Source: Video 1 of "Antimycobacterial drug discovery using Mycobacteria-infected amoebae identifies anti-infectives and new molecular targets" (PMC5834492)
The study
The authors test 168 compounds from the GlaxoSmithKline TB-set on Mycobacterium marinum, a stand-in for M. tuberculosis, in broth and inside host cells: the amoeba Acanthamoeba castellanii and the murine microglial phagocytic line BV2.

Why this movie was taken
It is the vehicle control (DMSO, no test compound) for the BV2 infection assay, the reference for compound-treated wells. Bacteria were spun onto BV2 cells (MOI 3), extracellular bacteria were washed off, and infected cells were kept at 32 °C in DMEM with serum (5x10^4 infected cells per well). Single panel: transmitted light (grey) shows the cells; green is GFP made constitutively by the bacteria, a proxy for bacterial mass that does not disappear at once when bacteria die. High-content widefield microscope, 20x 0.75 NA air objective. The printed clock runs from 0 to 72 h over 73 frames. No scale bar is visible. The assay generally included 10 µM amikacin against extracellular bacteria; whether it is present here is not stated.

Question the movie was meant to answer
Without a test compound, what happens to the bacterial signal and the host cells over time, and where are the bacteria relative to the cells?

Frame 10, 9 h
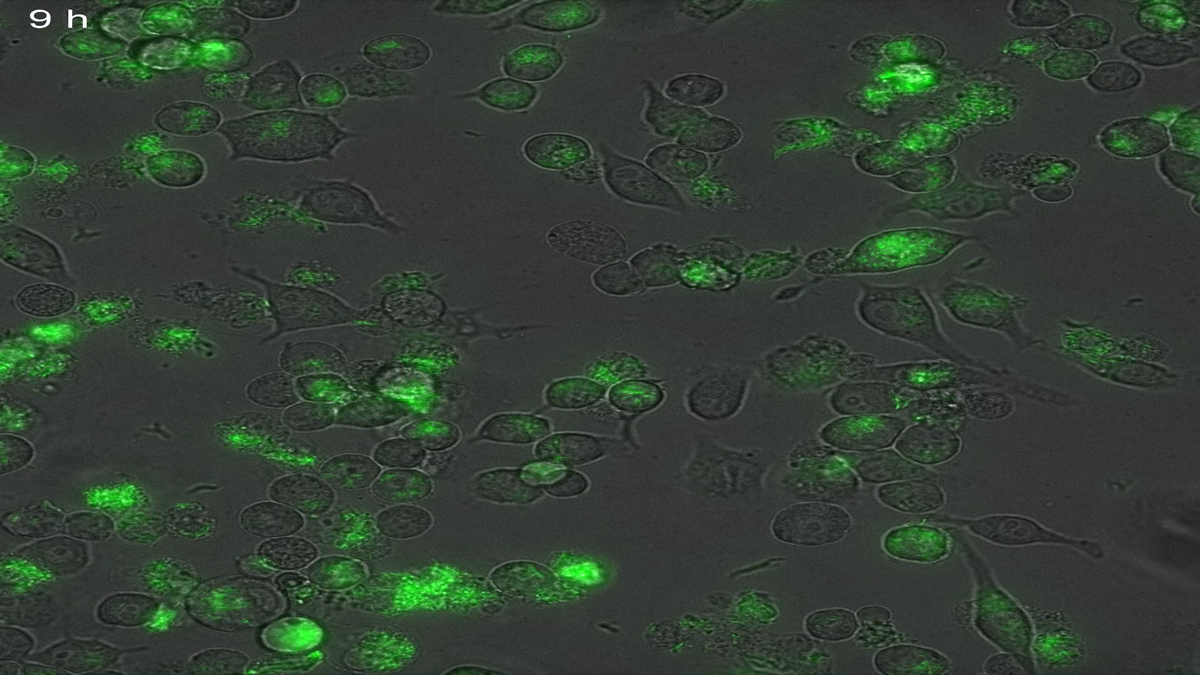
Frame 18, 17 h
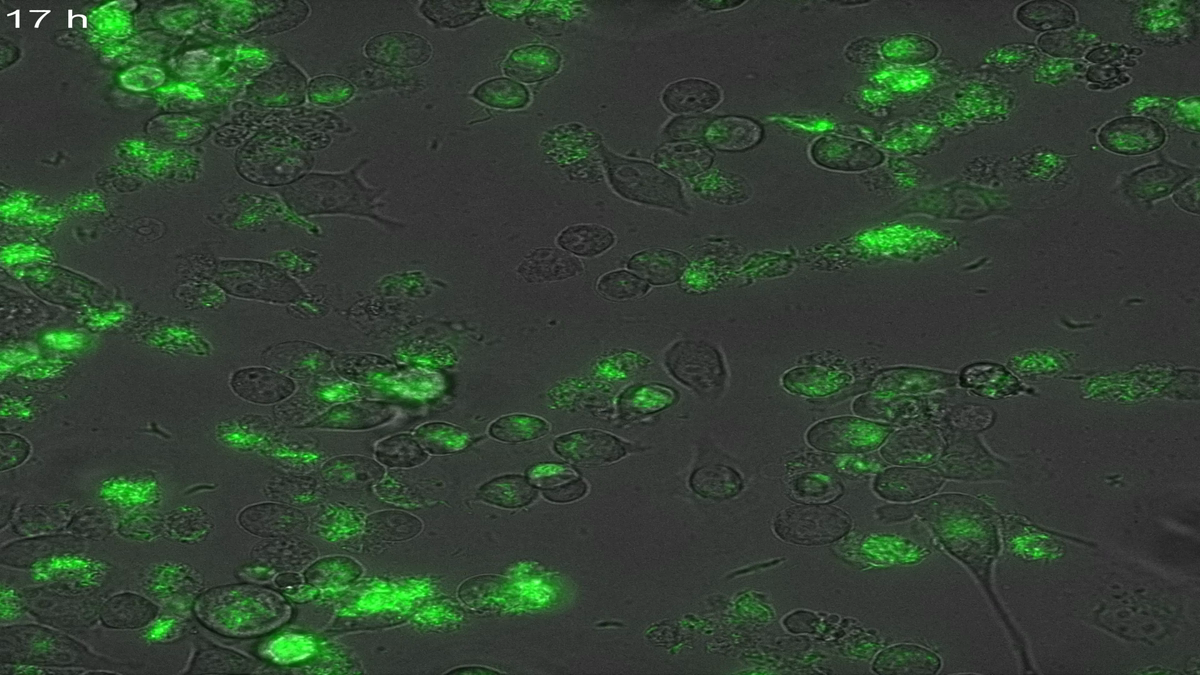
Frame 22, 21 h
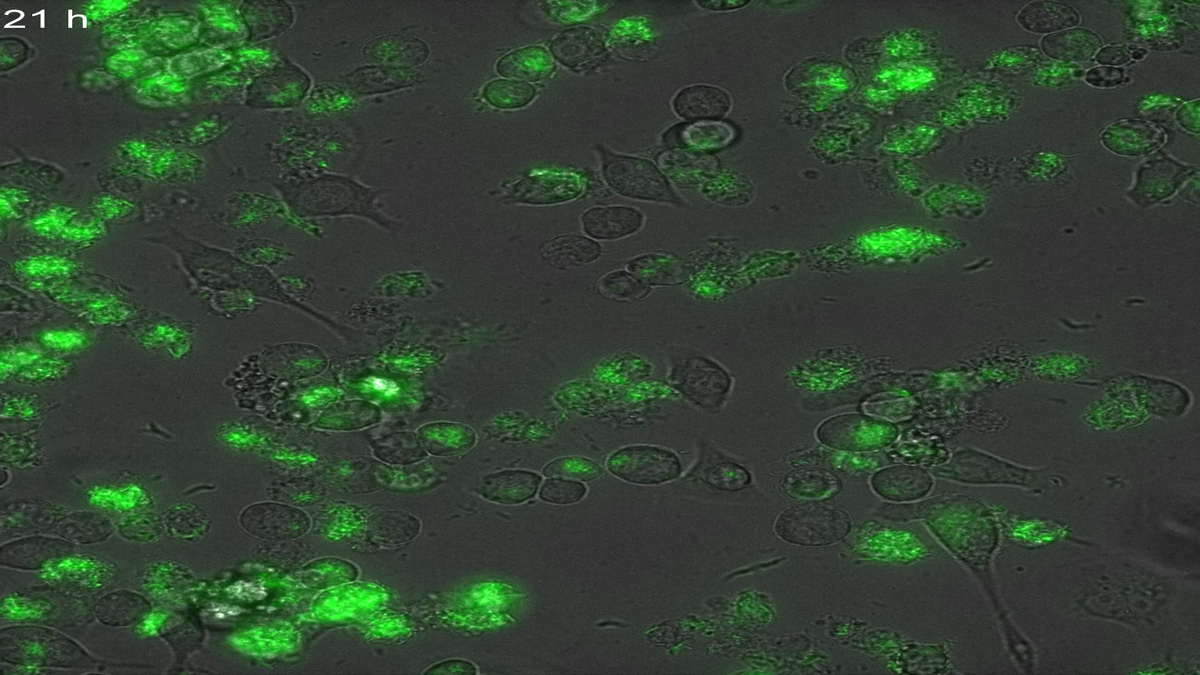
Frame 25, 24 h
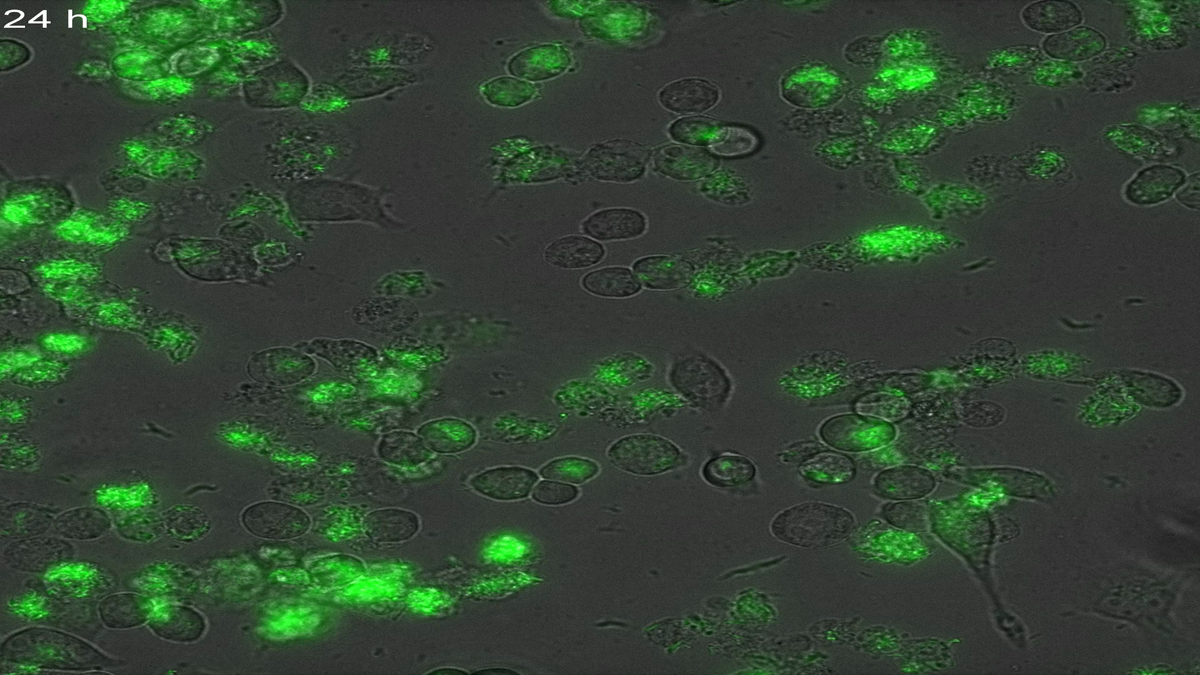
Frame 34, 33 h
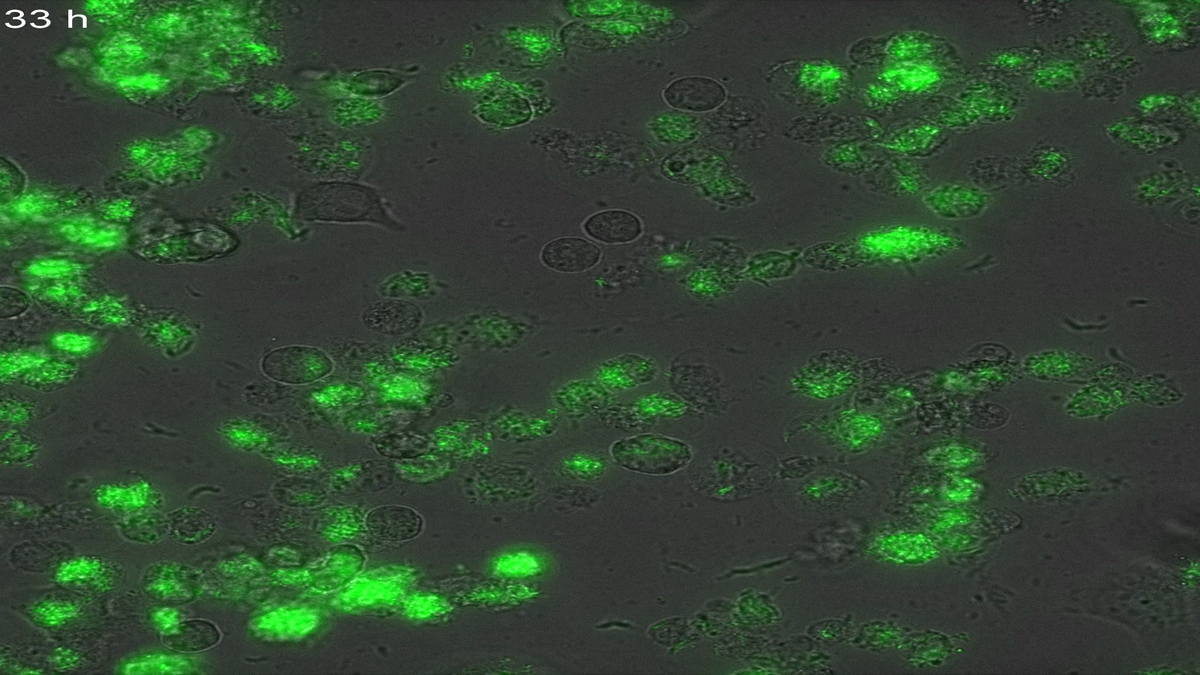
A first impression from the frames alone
Three touching hosts with very different bacterial loads break down in the same two-hour window. Seen: at 24 h all three have smooth, sharp outlines in contact. By 26 h the large one is a diffuse granular remnant, the bright one a compact bacterial patch, and the one without obvious GFP a faint ghost. Simultaneous loss across loads argues against each cell dying when its own bacteria reach a threshold. Inference: death may spread by contact or local release of toxic contents, or one collapse may disrupt its neighbours; chance is possible because death is frequent then. It is not a general rule: other touching pairs here die hours apart, for example one partner at 14-16 h while the other stays intact.

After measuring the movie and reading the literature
Three touching infected cells burst within one hour
Three touching microglia carrying different amounts of bacteria all burst between two consecutive hourly images (1 such trio in 1 movie), but touching cells elsewhere in that movie did not die together more often than chance predicts.

Three microglia that had touched or overlapped from early in the recording keep smooth, bright-edged outlines through 25 h. In the next hourly frame all three are granular ghosts. This is one trio in one movie, and the window is one interval, not two hours. The field did not jump or lose focus, and nearby cells stay crisp.

Their loads differ. Integrated green just before rupture is about 43,000, 25,000 and 5,600 units; much of the last is probably neighbour glow, since it drops to about 1,900 once the cells separate. Green stays with the two brighter remnants. One weakness: the large cell's outline contrast was already falling over the two preceding hours, so its step rests mainly on the images. For these three cells, a single common GFP level for bursting does not fit. GFP does not report virulence, bacterial position or host state.

Does contact spread death? The necessary test came out against a general effect. I annotated 87 deaths and their contacts. Of 40 pairs still touching when the first partner died, 33 died at least 2 h apart, median gap 6.5 h. Five share a frame: three within this trio, one pair at frame 28, one at frame 33. Chance predicts 1.7 to 1.9. The excess (P 0.02-0.04) comes from the trio, which was chosen for synchrony and is one event. Without it, 2 of 37 share a frame against 1.7 expected, with no excess within 1, 2 or 3 h. Chance gives some touching triple dying together in about one such movie in eight. The census is unblinded and by eye.

Single cases point both ways. A fourth cell that left the trio outlived it by ten hours, but it also outlived another neighbour it had touched. A cell in contact with the frame-33 pair survived nine hours more. Ancestry is a further rival: the frame-28 pair look like sisters, but the trio's ancestry precedes the recording. Videos 2 and 3 were opened but could not be scored.

The source paper says untreated bacteria kill their hosts; Figs 4 and 6 and the passages read do not time individual deaths or discuss neighbours. The nearest paper opened shows ferroptosis spreading through membrane contacts, with a delay and without infection; neighbour killing by re-uptake is known for M. tuberculosis. What is left is a single anecdote. I judge the observation true, coincidence during the death peak most likely, and contact or lineage coupling untested. Minute-scale imaging with a membrane dye would decide.

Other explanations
1. Contact or local-release spread, about 20%. For: 3 of 3 touching cells; the fourth cell, once apart, outlived them by 10 h (n=1); two other touching pairs with unequal GFP burst together. Against: the fourth cell then touched another neighbour (frames 26-28) that burst at frame 30 and itself survived to frame 37; the cell in contact above the frame-33 pair survived to frame 42; 33 of 40 touching pairs die 2 h or more apart; no excess outside the trio.
2. Shared lineage or a cytoplasmic bridge, about 15%. For: the frame-28 pair appears to come from one cell dividing at frames 2-6, and an apparent sister pair from about frames 11-13 bursts at frames 35 and 36. Against: trio ancestry precedes the recording and loads are unequal; only these 2 apparent sister pairs, judged by eye.
3. Mechanical rupture by one bursting neighbour, about 5%. For: contact. Against: no partner deformation in frame 26, though hourly sampling could hide it.
4. Imaging artefact, below 1%: excluded by a check and sharp neighbours.
5. Global shock: below 1%; only 3 annotated deaths in that frame, 40 cells at risk.

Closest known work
Nearest: PMC11947162 (opened, keyword passages): ferroptosis spreads between touching cells, needing alpha-catenin contacts and extracellular iron. Same: lytic death in adjacent cells. Differs: optogenetic trigger in HeLa, no infection, neighbours die with a delay; no order is resolved here.
PMC7210277 (opened, keyword passages): M. tuberculosis pyroptosis propagates when neighbours engulf bacteria from dead cells; it otherwise calls pyroptosis cell-intrinsic. Differs: re-uptake, not same-hour rupture.
PMC5319838 (opened, keyword passages): serial killing of macrophages through uptake of dead infected cells; bacteria stay with the dead cell. Differs: sequential.
PMC11639682 (not opened; search text): ferroptotic trigger waves. PMC6303304 (not opened; search text): sister-cell correlations in division and apoptosis timing.
Left as new: only one anecdotal trio of M. marinum-infected microglia with unequal GFP rupturing within one hour.

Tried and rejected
Splice, drift or focus change at frames 26-27: rejected. General contact synchrony: no excess outside the trio. A first window test (5 pairs against 3.2 expected, P 0.20 with the trio; 2 against 3.1, P 0.84 without) overestimated ties by ignoring that either partner may die first; a check corrects it. Scoring Videos 2 and 3 failed at the picture limit. The census is one unblinded observer, uncertain by a frame or more in dense areas, with contacts judged by eye; the P values carry that error, and pairs sharing a cell are treated as independent in a check.

